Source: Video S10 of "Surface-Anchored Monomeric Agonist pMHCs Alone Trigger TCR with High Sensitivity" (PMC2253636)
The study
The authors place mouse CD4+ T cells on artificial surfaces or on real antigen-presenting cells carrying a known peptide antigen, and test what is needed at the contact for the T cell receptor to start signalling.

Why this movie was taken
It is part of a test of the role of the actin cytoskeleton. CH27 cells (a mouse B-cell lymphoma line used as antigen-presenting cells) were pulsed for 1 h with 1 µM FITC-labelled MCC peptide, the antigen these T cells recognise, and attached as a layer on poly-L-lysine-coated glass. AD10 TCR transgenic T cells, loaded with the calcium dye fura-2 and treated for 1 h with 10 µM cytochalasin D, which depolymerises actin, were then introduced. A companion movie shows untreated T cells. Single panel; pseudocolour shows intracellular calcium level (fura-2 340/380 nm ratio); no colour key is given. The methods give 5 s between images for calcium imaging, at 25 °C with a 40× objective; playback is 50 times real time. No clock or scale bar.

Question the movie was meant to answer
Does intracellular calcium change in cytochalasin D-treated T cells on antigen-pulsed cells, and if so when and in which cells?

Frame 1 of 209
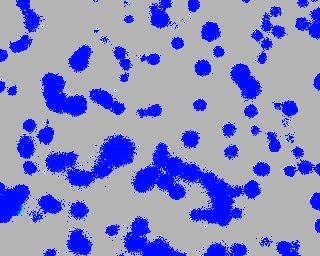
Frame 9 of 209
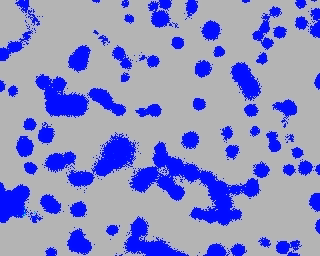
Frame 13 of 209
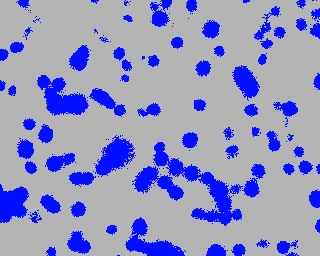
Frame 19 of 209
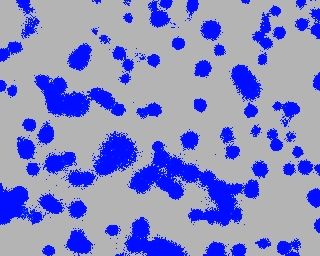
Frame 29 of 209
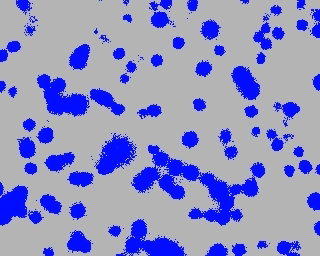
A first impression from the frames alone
No cell-wide calcium rise in about 17 min on antigen-pulsed CH27 cells with actin disrupted. Frames: every object stays almost entirely at one low ratio level, apart from small or speckled exceptions. Established: productive TCR signalling through PLCγ1, ER store release and CRAC entry raises the ratio of a whole T cell. According to the notes, the companion movies show sustained rises in untreated cells and in treated cells after receptor crosslinking. Inference: an intact actin cytoskeleton is needed at or before early TCR signalling on cell-borne antigen. The movie cannot separate failed engagement from failed signalling.

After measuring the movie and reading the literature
Actin-disrupted T cells stay calcium-silent on antigen cells
In this movie none of the tracked objects, described as T cells with drug-disrupted actin on cells carrying their antigen, showed a displayed cell-wide calcium rise in about 17 minutes, as the authors already report, though the colour scale could hide small rises.

First, what could not be tested. The movie holds neither raw ratios, a marker for antigen-presenting cells nor an ionomycin endpoint, and there is one movie per condition. It can show that a large response is missing; it cannot show why.

Within that limit the first reader was right. None of 95 tracked segments in S10 rose, including 33 beginning after frame 10, and snapshots found 0 of 63-72 objects raised at each of six frames. These are segments, not unique cells. The same code found rises in 38 of 47 segments of untreated cells (S9) and in 0 of 118 on antigen-free bilayers (S2). In drug-treated cells, receptor crosslinking took high objects from 0 of 102 to 142 of 143 (S12). So the drug leaves cells able to raise calcium.

Some measurements count against a perfectly flat movie. Interior pixels just above the colour floor grew steadily from 0.13% to 2.64%; about 71% of the late ones lay in one tile that includes the large speckled clump, and S2 went only from 0.04% to 0.26%. Edge mixing alone does not explain this, and the cause is unknown. Injected rises covering a whole core were found in 198 of 198 objects, but those covering 30% in only 2 of 198. Small or local rises could therefore be hidden. The only colour bar is on the untreated panel.

The best explanation is that disrupting T cell actin prevents the large response to antigen on CH27 cells. Whether this happens through poor contact, failed receptor triggering or failed PLCgamma1 activation is open. Crosslinking is a strong stimulus and does not settle it; the paper's own Figure 4 shows that a 1 uM pulse gives a weak IL2 response (shorter pulse). Cytochalasin D lowers phospho-ZAP70 and phospho-PLCgamma1 on anti-CD3 surfaces (PMC4355629), which allows early and late steps. Contact in both conditions is reported in Fig. S8, which I could read only as a legend, and its quality is unknown.

The source paper states the result: pretreated cells 'showed no response (Figure 5D and Video S10)', and Figure 5D shows it. Figure 5E plots traces only for drug added after the peak. PMC2593776 cites earlier work that the drug aborts antigen-induced calcium rises; that original could not be opened. What I add is counts and limits, not biology. The finding is real, ordinary for this paper, and already published there.

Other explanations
1) Poorer or less dynamic contacts, about 35% (a route for the actin effect as much as a rival). For: the paper says mobility and shape change fell. My motion figures are weak: drift-corrected median 1.2 px per 20 frames in S10, 1.7 in S9, 0.9 in S12, small differences and S9 cells are arriving. Against: contact is reported in both (Fig. S8, legend only). Not countable here.
2) Small rises hidden by the display, about 20%. For: hues sit at the scale floor, under half-core rises are missed by my measure, and near-floor pixels creep from 0.13% to 2.64%. Against: about 71% of these lie in one tile and object cores do not shift.
3) Different display scale from S9, about 10%. For: only Figure 5C carries a colour bar, shared scale not stated; S2 has a visibly different floor hue (240 vs 237.6). Against: S10, S9 and S12 share nearly the same floor hue, which does not prove equal ratios.
4) Many blue objects are CH27 cells, about 7%. For: S10 singles are wider (about 12 px) than in S12 (about 9), like S9 (about 11); of 9 S9 segments starting by frame 11, 4 stay blue. Against: it would have to cover nearly all 95 segments.
5) Unhealthy cells or poor loading in this preparation, about 5%. Against: S12 drug-treated cells respond, but that is another preparation.
6) Response over before frame 1, about 5%. For: 62 of 95 segments are present in the first frames. Against: S9 responses last and 0 of 33 late segments rise, though late starts may be re-detections, not arrivals.

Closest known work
PMC2253636 (source, opened): the same experiment and conclusion. New here: only per-object counts, sensitivity limits and the small near-floor colour drift; nothing biological is left as new. Nearest other paper opened: PMC2593776, which states cytochalasin D 'aborts antigen induced [Ca2+]i increase', citing Valitutti 1995; it is a citation there, and its own experiments are on TCR mobility. Valitutti 1995 (PMC2191861) could not be opened. The source cites a previous report for suppression of an ongoing flux, not for pretreatment. PMC4355629 (opened by keyword): mouse CD4 T cells on anti-CD3/ICAM1; CytoD reduces phospho-ZAP70 and phospho-PLCgamma1, CK666 spares early steps but impairs PLCgamma1 and calcium; different ligand and readout. PMC4779853 and PMC12992811 (reviews, opened by keyword): the first cites the source paper; neither passage read adds a test of this case.

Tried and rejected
Non-blue pixels as a cell-wide event: 202 of 242 lie in one clump. Changes of coloured area as signal: field-wide jumps, so probably exposure, focus or threshold (inference; none separately tested). Whole-object non-blue fraction: too permissive in S9, 45 of 47, replaced by core hue, 38 of 47. Explaining the late hue shift by mixing with grey at edges alone: rejected, because it persists in interior pixels; it is left unexplained. Four-site injection (3 of 4): replaced by injection in all objects. Treating S12's 195 of 288 segments as a response rate: replaced by snapshots before and after crosslinking. Calling motility reduced from my tracks: too weak.

